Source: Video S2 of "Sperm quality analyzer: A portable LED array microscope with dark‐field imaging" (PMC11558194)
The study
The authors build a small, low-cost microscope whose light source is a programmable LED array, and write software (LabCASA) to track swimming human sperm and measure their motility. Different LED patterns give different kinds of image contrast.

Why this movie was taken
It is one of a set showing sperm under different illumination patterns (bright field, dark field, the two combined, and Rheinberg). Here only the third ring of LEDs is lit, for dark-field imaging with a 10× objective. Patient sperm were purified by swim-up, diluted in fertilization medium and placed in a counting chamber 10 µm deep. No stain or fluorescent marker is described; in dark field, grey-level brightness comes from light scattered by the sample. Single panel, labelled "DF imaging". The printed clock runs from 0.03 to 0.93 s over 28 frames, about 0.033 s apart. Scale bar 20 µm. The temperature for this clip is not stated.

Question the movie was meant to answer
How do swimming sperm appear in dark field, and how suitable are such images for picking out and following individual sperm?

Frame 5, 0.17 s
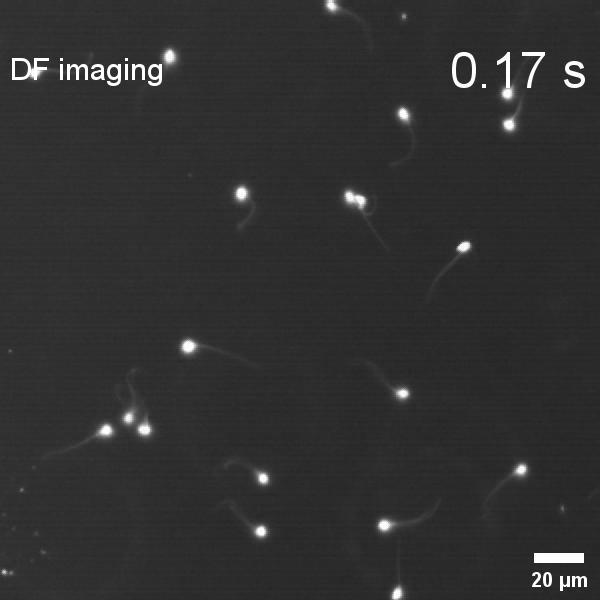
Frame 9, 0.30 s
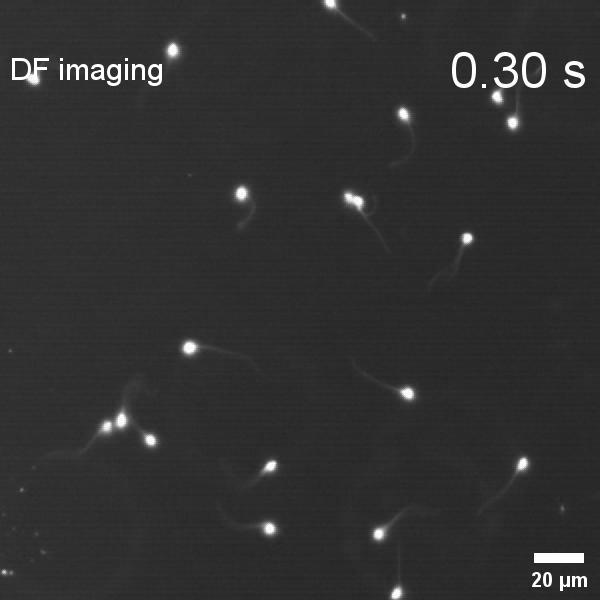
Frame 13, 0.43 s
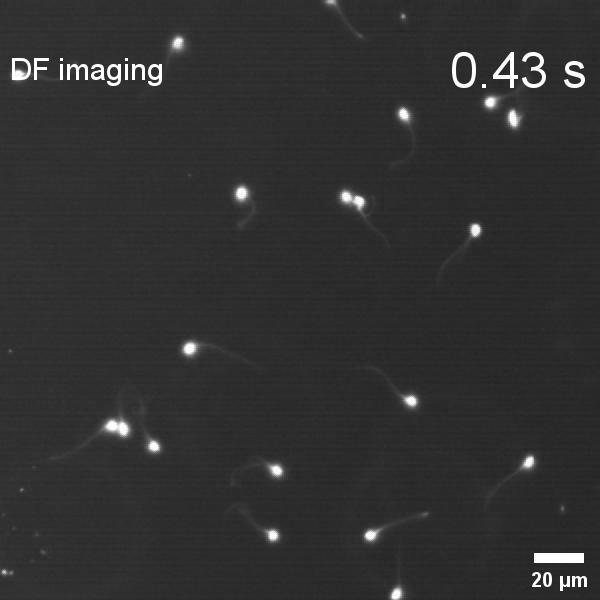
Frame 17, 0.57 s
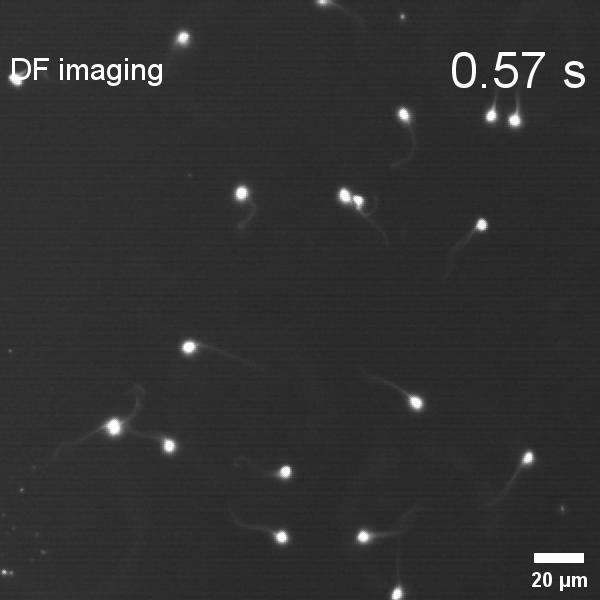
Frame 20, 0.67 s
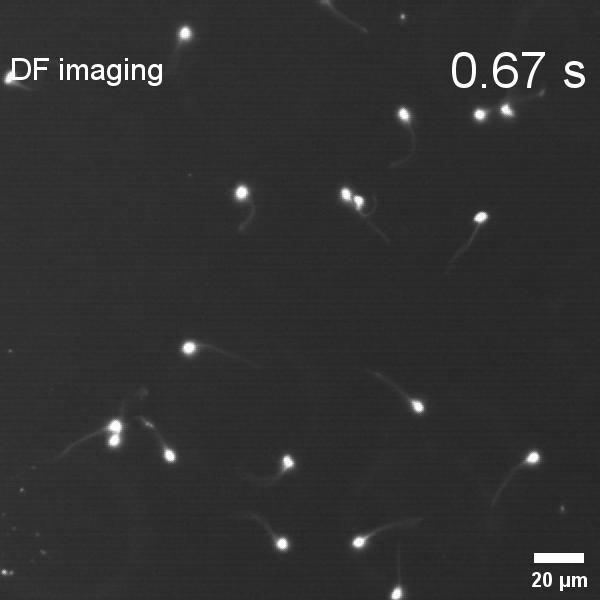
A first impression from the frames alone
A bright knot in the outer tail appears about twice per beat, usually just before the bend flips. Seen: in the upper neighbour a compact bright spot appears in the outer tail at about 0.10, 0.23, 0.40, 0.53, 0.73-0.77 and 0.90-0.93 s. These times are 0.13-0.23 s apart, about half of the 0.33 s cycle. Most spots come one or two frames before the tail changes side (flips near 0.13, 0.27, 0.43, 0.57-0.60, 0.77 and 0.93 s). The notes mention isolated spots but not this phase-locking. Established: a tail segment pointing along the optical axis, or tightly curled, puts more scatterer into one spot. Inference: each half-beat may end with the outer tail leaving the plane or hooking tightly. Two spots per cycle suggest an out-of-plane component at twice the beat frequency, as in a figure-of-eight or twisted beat, rather than one event per turn of a simple roll. Because the knot precedes the flip, the outer bend may have to run off the tip before the base switches sides. With one well-resolved cell and about six events, this is a lead only.

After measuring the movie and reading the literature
Bright tail knot at beat reversals, one sperm
In one of seven moving human sperm examined, a bright spot in the outer tail appeared within about one video frame of each of six side-to-side reversals; the likeliest but untested cause is ordinary folding or refocusing of the bent tail.

A sperm swims by sending bends from neck to tail end. The first reader saw a bright knot in one cell's outer tail about twice per beat, just before the bend flips, and suspected out-of-plane motion at twice the beat frequency.

What the idea needs most could not be tested: the depth of the tail, and sampling faster than 30 frames/s. Knot width and tip speed were not measured. Everything about cause is inference.

The knot is real in that one cell. Brightness reaches 25-42 grey levels above background on frames 3, 7, 12, 16, 23 and 28. The basal bend reverses six times, and each of 6 reversals has a knot within 0.8 frame, on alternating sides. The lead is not confirmed: 4 of 6 knots follow the flip, mean +0.23 frame. The pairing beats random frames (p=0.009) but not clearly a null that keeps the observed spacing (p=0.06).

It does not generalise: 1 of 7 movers shows it. The lower neighbour has one strong and one weak knot over eight flips, both more than a frame after a flip, and is dimmer near flips than elsewhere (9.6 versus 15.1). Lower-left swimmer c21 shows about one streak per cycle. Four others show no outer knots. Bright distal segments appear at times in two of four other movies, with no phase relation shown.

The likeliest account is geometric and optical. The distal tail trails the base by up to 1-2 frames, so at a basal flip the old bend is near the visible end, hooked, foreshortened or in focus. Hooks or loops just precede at least 4 of 6 knots by eye. Against the simplest version, knot frames contain more tail light than others, so folding alone is probably insufficient, and most cells lack the pattern. Refocus is plausible: a dark-field study states that a flagellum crossing focus gives a doubled signal near the tip, a false second harmonic (PMC6357160). Against doubled out-of-plane motion, head brightness follows the beat rhythm rather than twice it, and the knot signal has no 6 Hz spectral peak.

The 3-4 Hz rhythm may itself be folded from a faster beat. The paper's supplement shows head-track speed still rising up to 100 frames/s, so 30 undersamples.

The source text, Data S1 text, and Figures 3, 4 and 7 do not describe the knots. Non-planar human beats are established (PMC8249298, PMC6023239). What remains new is one cell with flip-paired bright knots.

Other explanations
1. True out-of-plane motion at twice the beat frequency, about 10%. For: two spots per apparent cycle in one cell; extra light at knots. Against: once-per-beat depth motion through focus also doubles the signal; head brightness peaks at 3.0 and 4.0 Hz, equal to the bend rhythm and not twice it; c21 has one streak per cycle; spectrum of the knot signal shows no 6 Hz peak. Needs depth imaging; not testable.
2. Cell rolling or tilt sets the spots, about 10%. For: head brightness varies once per cycle. Against: two alternating spots per cycle. Head sum may include changing neck light.
3. Motion smear, brightest when the tail is momentarily still, about 8%. Exposure is unstated and tip speed was not measured. Against, by eye only: the brightening is local rather than along the tail.
4. Coincidence of sparse spots with flips in one selected cell, about 5%. For: p=0.06 with spacing kept, one of seven cells.
5. Droplet or debris, about 2%. Against: spots vanish within a frame or two and swap sides.
Caveat across all: at 30 frames/s the 3-4 Hz rhythm may be folded from a higher frequency. The outward wave excludes folding from just below 30 Hz, not just above it. If folded, before/after order means nothing. No near-duplicate frames in the main movie.

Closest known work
NEAREST: PMC6357160 (SpermQ, passages read). Same: dark field; a flagellum crossing focus gives a twice-per-beat signal near the tip, called a false second harmonic; depth affects intensity. Differs: head-tethered mouse sperm, profile width not a bright knot, fast camera. Left as new: only that one free human sperm shows bright knots paired with basal flips.
PMC8319204 (passages read). Same: human sperm in dark field; flagellum gets wider and dimmer out of focus. Differs: depth measured at 500 frames/s; no knot in passages read.
PMC8249298 (passages read). Same: non-planar human beat, about 7 um depth. Differs: holography, torsion peaks at low curvature, no knot.
PMC6023239 (passages read). Same: depth waves travel along the tail; human about 10 um, about 7 Hz. Differs: holography, no knot.
PMC5680276 (passages read). Second harmonic in tethered human sperm in dark field; waveform curvature, not a spot.
PMC10729817 (passages read). Moving light flashes on human sperm heads mislead about rotation; heads, not tails.

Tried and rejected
Wide-sector knot detection rejected: neighbouring tails contaminated frames 4-6 and 14; narrowed in a check. c21 automated scores unusable before about frame 19 because cells overlap, so streaks were counted by eye. S5 traces for five cells not used: coloured tracks and near-duplicate frames 4-5, 14-15, 28-29. Phase locking in the lower neighbour tested and not found. Light-conserving pile-up as sole cause not supported, with mask and threshold caveats. Knot spectrum gave no 6 Hz peak. Debris judged unlikely. Not run: knot width versus focus, tip speed versus brightness.

